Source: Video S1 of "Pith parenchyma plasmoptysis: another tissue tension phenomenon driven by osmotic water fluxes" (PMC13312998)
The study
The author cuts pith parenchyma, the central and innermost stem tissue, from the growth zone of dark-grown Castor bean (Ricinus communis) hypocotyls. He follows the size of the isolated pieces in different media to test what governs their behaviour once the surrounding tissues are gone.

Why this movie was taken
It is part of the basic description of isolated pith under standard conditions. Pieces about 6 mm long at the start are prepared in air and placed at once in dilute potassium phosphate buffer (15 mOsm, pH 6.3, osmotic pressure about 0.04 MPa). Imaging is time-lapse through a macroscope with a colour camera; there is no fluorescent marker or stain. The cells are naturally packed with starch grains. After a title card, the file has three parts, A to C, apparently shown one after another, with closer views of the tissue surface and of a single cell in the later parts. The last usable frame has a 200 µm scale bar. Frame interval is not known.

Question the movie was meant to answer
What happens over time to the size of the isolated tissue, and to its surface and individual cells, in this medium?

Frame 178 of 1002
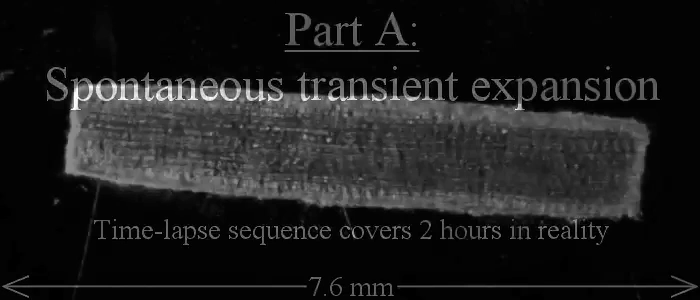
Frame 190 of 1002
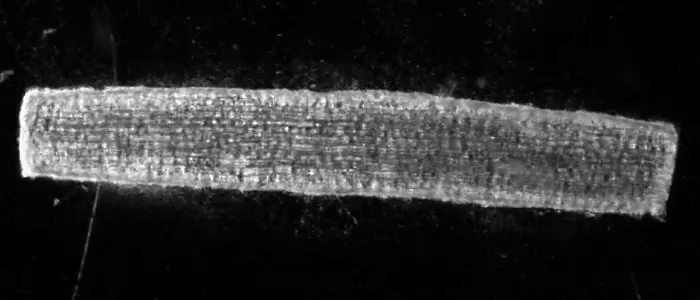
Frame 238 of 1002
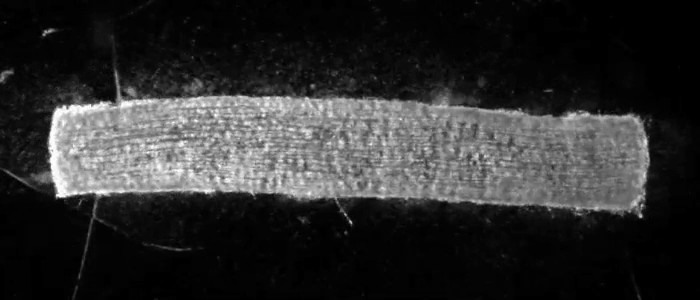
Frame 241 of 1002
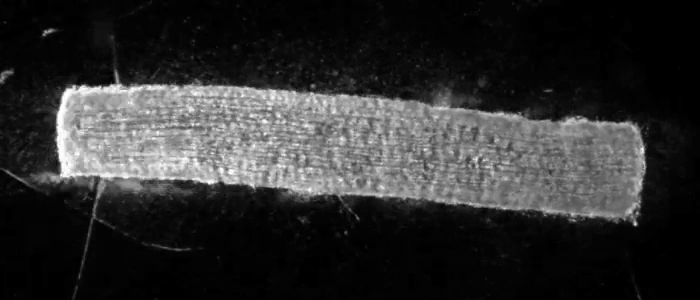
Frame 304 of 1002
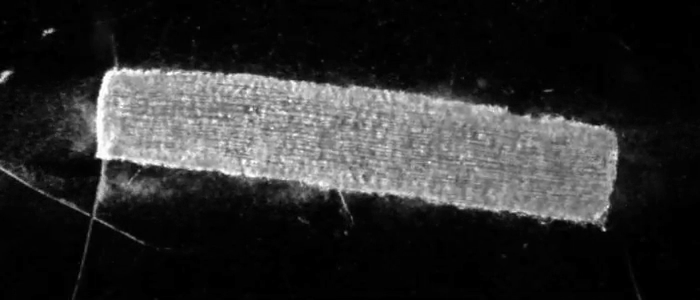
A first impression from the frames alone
Apparent whole-piece volume does not rise during the expansion. The piece goes from about 6.3 x 1.2 mm to 7.1 x 1.13 mm, then settles near 5.55 x 1.15 mm. If the section were circular, volume would be almost unchanged during the lengthening and about a fifth lower at the end; part B gives a slight fall on extension. This sits awkwardly with simple swelling by water uptake. Inner cell files keep their spacing while lengthening, so the core probably gains volume while the flanks lose it, by cell collapse, loss of trapped air or shed cells. A change in the unseen depth could also explain it.

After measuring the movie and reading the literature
Pith core lengthens while its cut sides thin
In two of two filmed pieces of castor bean pith placed in dilute buffer, the inner cell files lengthened by about 15% while keeping their sideways spacing, and nearly all the narrowing of the outline came from a band about 0.2 mm wide along each cut side.

Depth, mass and turgor were not recorded, so the claim that whole-piece volume does not rise cannot be tested here, and neither can the cause proposed below.

The narrowing itself is real in 2 of 2 pieces. With edges taken at the steepest gradient, part A lengthens 15.7% while narrowing 7-10%, and part B lengthens 15.2% while narrowing about 7%, reaching 11% later. Length times width squared stays within about -6 to +3% up to greatest length and ends near 0.82. That is not a volume: the Methods describe a bar cut from a lamella 0.8-1.2 mm thick. With fixed depth the same data give a gain of up to 7-8%, and other thresholds give a rise in B. The piece in Fig 2A seems by eye to keep almost its full width while lengthening by about a fifth. There is no conflict with the paper's evidence that expansion needs water and depends on osmolarity.

The reader's second guess holds up better. Tracking of cell-file texture, which recovered a synthetic contraction, shows that the central core keeps its lateral spacing within 1% up to greatest length in 2 of 2 pieces. The narrowing lies in a band of 0.2 mm along each side, which loses 35-50 um, alike on both sides, and marginal texture moves in with the edge. In part A, the one piece measured, core and margin stretch lengthwise by nearly the same amount; core face area rises 17% and margin area falls 13%. As A shortens, the core narrows to 0.945 and the margin rewidens from 0.73 to 0.89.

I infer a turgid core pulling along a margin of cut or early-burst cells. Some results speak against stretch as the whole story. The margins go on thinning after length has peaked in both pieces, B shows no rewidening before it ends, and A never fully recovers. Continuing loss of marginal cells probably contributes about as much. A change of depth, or turning of sloping side faces, is not excluded.

The other movies help little. In oil with source tissue (S3) the outline does not stay narrower, but the core narrows 1-2% over a smaller extension. In S2 the outline narrows after water is added, but so does the core, and the droplet refracts.

The paper measures length only. Bursting at cut surfaces is known (PMC8990966). What is left as new is the core/margin split in two pieces, a caution for reading outlines. Side-on imaging and viability staining of the margin would settle the cause.

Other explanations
1. Marginal cells burst, collapse or are shed, with no need for stretch. For: 35-50 um lost per side, perhaps one cell layer (inference from the part C scale bar); thinning continues after peak length in both pieces; final flank face area 0.81 in A. Against: marginal texture stays trackable and rewidens in A. About 35% as the main cause.
2. Unseen depth change: the bar bulges in depth, or the bright flanks are sloping cut sides that change their angle. For: depth not recorded; flanks are bright bands at time 0. Against: both flanks alike, core spacing constant, two pieces. About 18%.
3. Trapped air lost or displaced. For: brightness of the core changes. Against: filling gas space need not alter the outline, and the core brightens where infiltration would be expected to darken it. About 4%.
4. Edge or lighting artefact. Against: marginal texture moves with the edge in 2 of 2 pieces. About 3%.
5. No net water uptake. Against: the paper's oil and osmolarity experiments; core face area +17% in A. Below 2%.

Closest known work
Nearest opened: PMC13312998, the source (opened). Same movies and the same lengthening, bursting and shrinkage; it has no width, core/margin or volume analysis.
PMC8990966, sweet cherry flesh (opened in passages): cells at a cut surface burst in water and less in stronger sucrose. Same type of marginal damage; no core/margin strain in the passages read.
PMC5792897 (abstract only): hypocotyl diameter falls on drying and recovers on rewatering; intact organ.
PMC6093493 (abstract only): strain gradients across cell walls, another scale.
Left as new: only the measured split between a core of constant lateral spacing and thinning cut margins, in two pieces. Hejnowicz & Sievers 1995 and Peters & Tomos 2000, cited by the source, were not found and not read, and may hold lateral data.

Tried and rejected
Fixed-threshold outlines: volume trend depends on threshold because of starch; replaced by gradient edges. Dense optical flow gave no output; replaced by patch correlation with a synthetic control. Roll of the bar: not favoured, since both flanks thin alike and core spacing is fixed. S2 tracking before water: first step spans a title fade, not usable. Finer S2 edge comparison returned no output. Axial stretch of core against margin was measured in A only and not repeated in B.

